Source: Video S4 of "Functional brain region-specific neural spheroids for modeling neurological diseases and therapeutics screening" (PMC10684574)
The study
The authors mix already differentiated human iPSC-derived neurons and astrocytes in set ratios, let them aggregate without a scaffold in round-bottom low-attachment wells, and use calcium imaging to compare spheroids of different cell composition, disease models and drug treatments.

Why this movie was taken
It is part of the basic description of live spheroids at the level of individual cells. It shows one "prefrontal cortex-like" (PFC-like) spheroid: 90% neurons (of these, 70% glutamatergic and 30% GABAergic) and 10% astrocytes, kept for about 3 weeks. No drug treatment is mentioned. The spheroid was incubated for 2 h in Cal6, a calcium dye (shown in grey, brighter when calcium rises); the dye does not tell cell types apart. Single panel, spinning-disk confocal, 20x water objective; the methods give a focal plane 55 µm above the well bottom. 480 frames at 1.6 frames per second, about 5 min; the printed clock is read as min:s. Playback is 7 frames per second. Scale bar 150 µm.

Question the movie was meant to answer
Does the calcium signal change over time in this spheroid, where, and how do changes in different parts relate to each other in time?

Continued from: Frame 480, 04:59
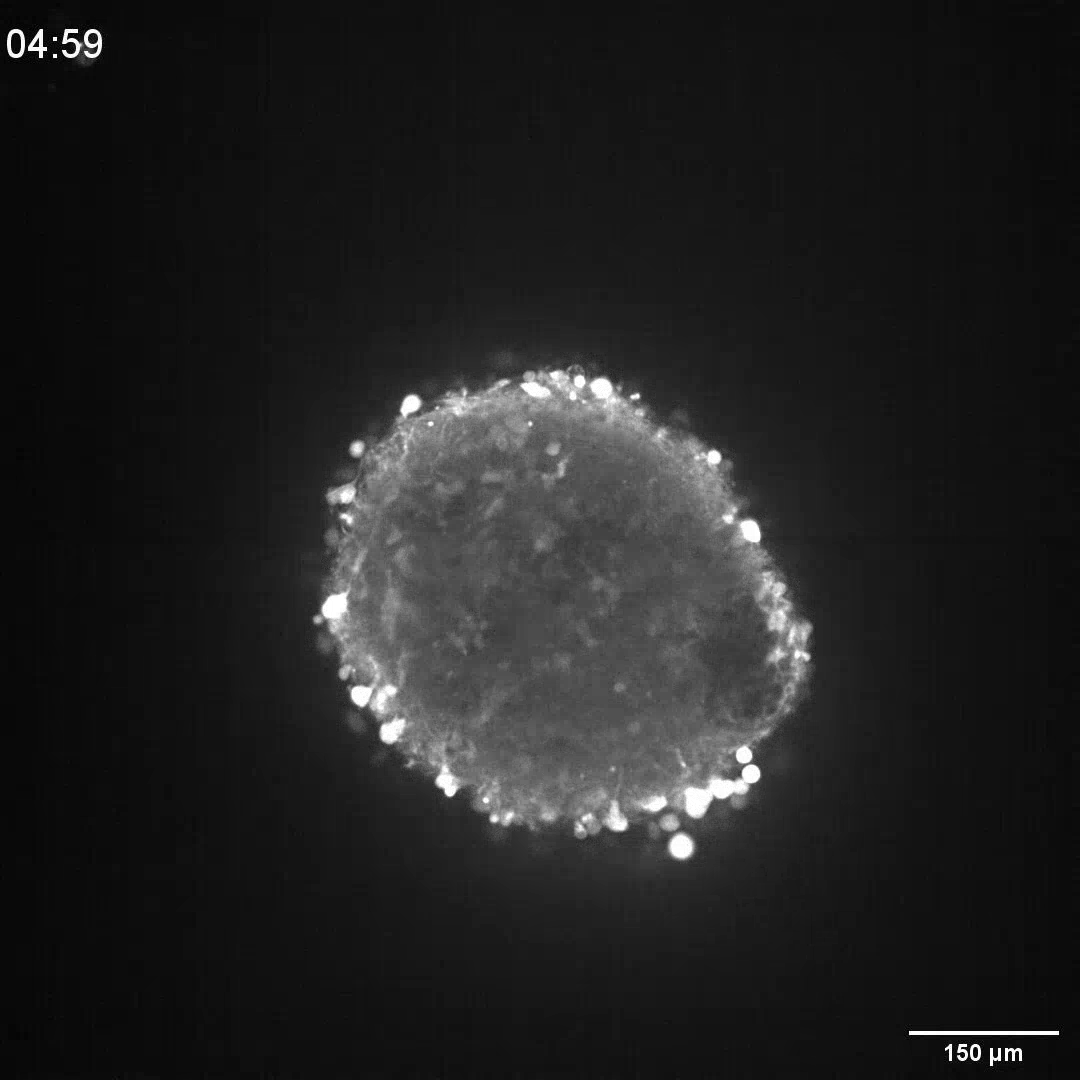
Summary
This neuron-rich spheroid behaves as one spontaneously and very regularly bursting network. It fires 65 bursts in five minutes. Calcium rises across core and neurite-rich margin within about 0.6 s, then clears almost fully over about four seconds. The interval is 4.9 s in the first 20 s, shortens to about 4.6 s and then stays between 4.3 and 4.8 s, varying overall by only about 3%. Peak height does not decline, so no exhaustion is visible. Recurrent glutamate synapses probably recruit the population: in other human iPSC neuron–astrocyte spheroids, blocking AMPA or NMDA receptors reduces the rate and size of such oscillations, and blocking sodium channels stops them [PMC7581002]. Adaptation, synaptic depression or inhibition probably ends each burst. Much of the signal probably comes from packed neurites. Against this shared beat, one triangular interior cell gives an extra response to about one burst in five, and one upper-pole cell shows a single slow rise. The round surface cells show no transients, but are too close to saturation to report any.

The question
The movie answers it largely. Calcium changes over time almost everywhere in the imaged plane, in one repeated pattern: the low at 01:25 and jump at 01:26, or the lows at 00:57 and 04:59, show it. Core, margin and flank pocket rise and fall in the same bursts. Moments caught mid-rise show the interior ahead of the margin each time, by probably a few tens of milliseconds, so a fast outward spread is likely, though a slower rise in the margin would look similar. The flank pocket brightens less than half as much as the core, and still less relative to its own resting signal. Unresolved are the exact ignition site and which cell types take part, because Cal6 does not identify cells and out-of-focus light blurs individual somata.

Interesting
First, the rhythm is almost clock-like. A deterministic recovery fits better than chance ignition; in models, spike-driven adaptation alone gives regular network bursts with periods up to several seconds [PMC5808224]. The VTA-like spheroid of the same study instead stays high for tens of seconds and repeats about every 70 s, so cell composition may set the pattern, though this compares single spheroids. I am confident of the regularity, less so of its cause. Fast imaging or electrodes, with blockers of AMPA, NMDA and GABA-A receptors and of calcium-activated potassium channels, would test it.

Second, the triangular interior cell joins strongly only at some bursts (00:58, 01:35, 01:49, 02:03, 02:30, 02:57, 03:29, 03:51 and 04:37 are clear), starting with the burst and fading over about four seconds. It may be a neuron near threshold or an astrocyte responding to released glutamate. Sparse cell-type-specific calcium reporters would decide.

Third, one rounded upper-pole cell brightens slowly from about 01:40 to 01:57 and has dimmed by about 02:15 while its neighbours stay the same. An astrocyte rise is plausible, a focus shift possible. Repeated z-stacks with an astrocyte-specific calcium reporter and a calcium-insensitive reference dye would separate these.

